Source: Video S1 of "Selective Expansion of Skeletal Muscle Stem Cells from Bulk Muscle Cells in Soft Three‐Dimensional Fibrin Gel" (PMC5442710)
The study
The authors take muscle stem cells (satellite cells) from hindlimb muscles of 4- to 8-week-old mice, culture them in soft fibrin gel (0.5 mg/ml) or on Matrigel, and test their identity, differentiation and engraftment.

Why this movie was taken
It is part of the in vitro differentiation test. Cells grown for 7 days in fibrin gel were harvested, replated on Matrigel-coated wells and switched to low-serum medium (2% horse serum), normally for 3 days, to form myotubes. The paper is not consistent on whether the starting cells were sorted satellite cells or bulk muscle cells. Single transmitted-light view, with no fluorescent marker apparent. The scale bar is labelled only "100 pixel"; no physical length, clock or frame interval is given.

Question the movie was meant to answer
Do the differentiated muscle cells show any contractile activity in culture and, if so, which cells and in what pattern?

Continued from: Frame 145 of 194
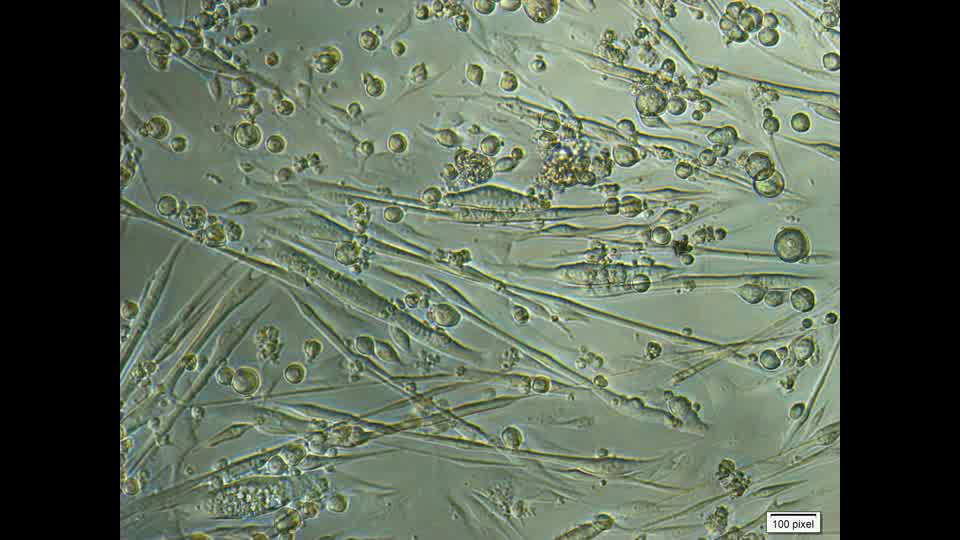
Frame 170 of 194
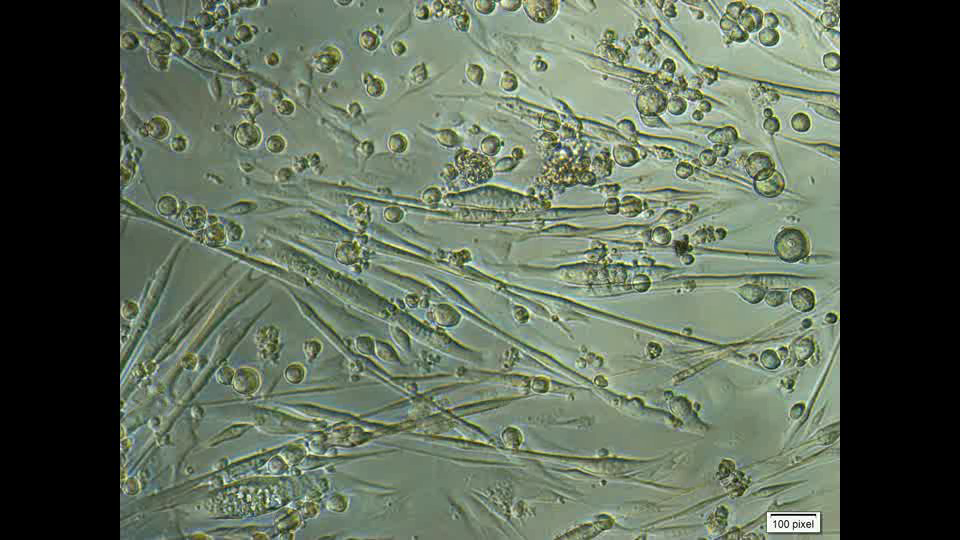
The active strand has resumed firing: it twitches partly near frame 147, rests for about eleven frames, then pulls at about 159, 162, 165 and 170, with the knot of rounded passengers restored between them. The gaps are 2, 12, 3, 3 and 5 frame steps, so there is no fixed rhythm; bursts of closely spaced twitches alternate with rests. Such timing would fit a membrane that hovers near threshold, or calcium release that needs variable time to reprime, neither of which is visible here. The pulls at 165 and 170 are as large as the earlier strong ones, while 147 and 162 are smaller, so force varies but shows no steady fatigue.

The oblique bundle is active too, at about 152, 155, 161 and 170, mostly when the strand rests. The slender myotube under the knot contracts with the active strand at 147, 165 and 170, but with the oblique bundle alone at 152. It thus seems to respond with either partner, perhaps through contact where the cells cross, or to share their firing by a route not visible here. The diagonal myotube and the broad granular fibre show no matching contraction.

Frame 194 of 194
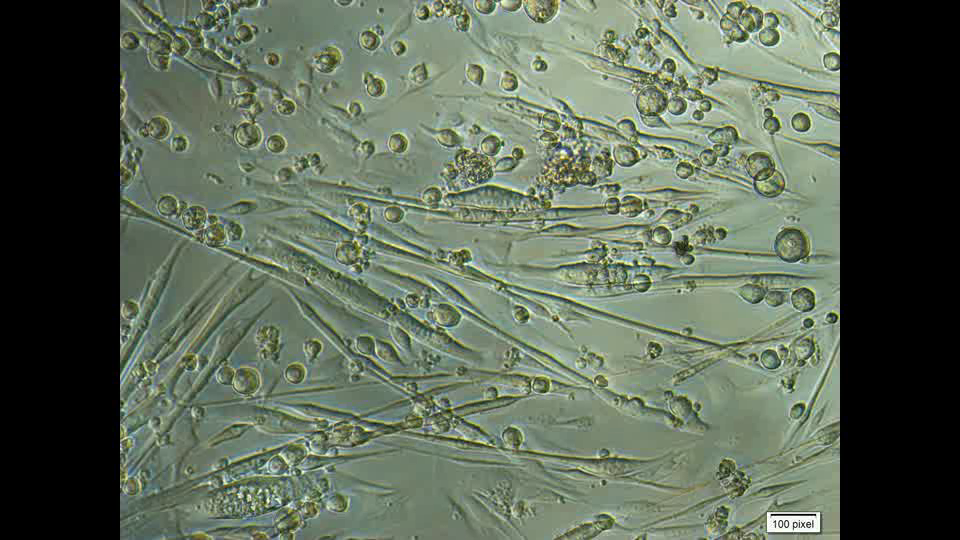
The active strand relaxes, rests for about twenty frames, then contracts once more at about frame 192 and is relaxed again in the last frame. In that late pull the knot of rounded passengers smears into haze and the small round cell beside the spindle-shaped segment vanishes; both return to their usual places. The pull looks as strong as the earlier full twitches, so excitability and anchorage last to the end of the movie. The spindle-shaped segment looks paler during the pull and sharper-edged at rest, as expected if the strand shifts and lifts slightly as it shortens.

During the strand's rest other cells carry on: the oblique bundle contracts at about 182 and 185, and the myotube beside the banded fibre and the strand next to the vacuolated fibre twitch at about 184 and 190.

The movie therefore shows spontaneous, reversible contraction in several myotubes with different timing, implying working excitation-contraction coupling without a visible nerve. Some pairs fire together more often than others, but there is no culture-wide synchrony. The broad granular fibre never moves; it may be immature, below threshold or damaged.

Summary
Low-serum culture had already produced long, aligned, myotube-like cells by frame 1. Spontaneous contraction then appeared in several of them. The most vigorous is a strand below the broad granular fibre, which carries rounded cells that blur away and return almost exactly to their places. It twitched about 32 times: at about 4, 12, 16, 21, 26, 32, 37, 41, 46, 57, 60, 65, 69, 72, 79, 81, 87, 92, 97, 102, 106, 109, 117, 120, 122, 145, 147, 159, 162, 165, 170 and 192. Pulls varied in strength, with weak ones at about 87, 92, 106, 120, 122 and 145. It rested longest at 123–144 and 171–191. Onset (96–97) and relaxation (60–61) could each take no more than one frame step. Its two ends move toward each other during a pull, so it shortens itself. The likely cycle is membrane depolarisation or spontaneous calcium release, cross-bridge pulling, SERCA reuptake and elastic recoil against intact anchorage. Calcium, voltage and sarcomeres were not visible, and without a frame interval no rate can be given.

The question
Yes, differentiated cells contract, in several places and without culture-wide synchrony. Besides the main strand, an oblique parallel bundle twitches at its own times (for example 19, 40, 84, 125, 130, 136, 152, 185), as do a slender myotube along the coarsely banded fibre (for example 9, 35, 71, 184) and, less often, a strand beside the vacuolated fibre (55, 102, 180). A myotube passing under the main crossing contracts mostly with the main strand, but also without it (111, 136, 152). The diagonal myotube and the broad granular fibre show no contraction. Within active spells the main strand's gaps are about two to eight frame steps, with longer rests between, so the pattern is intermittent rather than metronomic. The clearest evidence is the pairs 60/61, 96/97 and 191/192, and 39/40 for the oblique bundle. The smaller movements are only a fraction of a cell's width and are easily overlooked by eye. One field cannot give the fraction of contractile cells.

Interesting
1. Firing in the main strand is clustered, and its strength varies: twitches shrink at 120 and 122 before the long rest, and the first pull after it (145) is also weak. Membrane potential or calcium-store loading may drift around threshold. Confidence is high for irregular timing and low for the mechanism. Calcium and voltage imaging, then tetrodotoxin or ryanodine-receptor block, would test it.

2. The oblique bundle keeps its own schedule (it fires at 125, 130, 132 and 136 while the main strand rests), yet the myotube under the crossing shares 11 of about 15 twitches with the main strand, several times more than chance overlap. Some myotubes may be coupled while others are separate; electrical interconnection has been inferred in cultured rat myotubes (PMC5095645). Being tugged at the crossing is an alternative. Confidence is high in asynchrony and moderate in partial coupling. Dye transfer, paired recording and cutting one partner would test it.

3. The moving cells are mostly slender, while the broad granular and vacuolated fibres stay still and the banded fibre is at most tugged along its edge. Bands and swelling could be nuclei, vacuoles or hypercontracted segments, so swelling may mark stress rather than maturity. Confidence is low. Nuclear, sarcomere and membrane-integrity staining after calcium imaging, across many fields, would test whether shape predicts function.

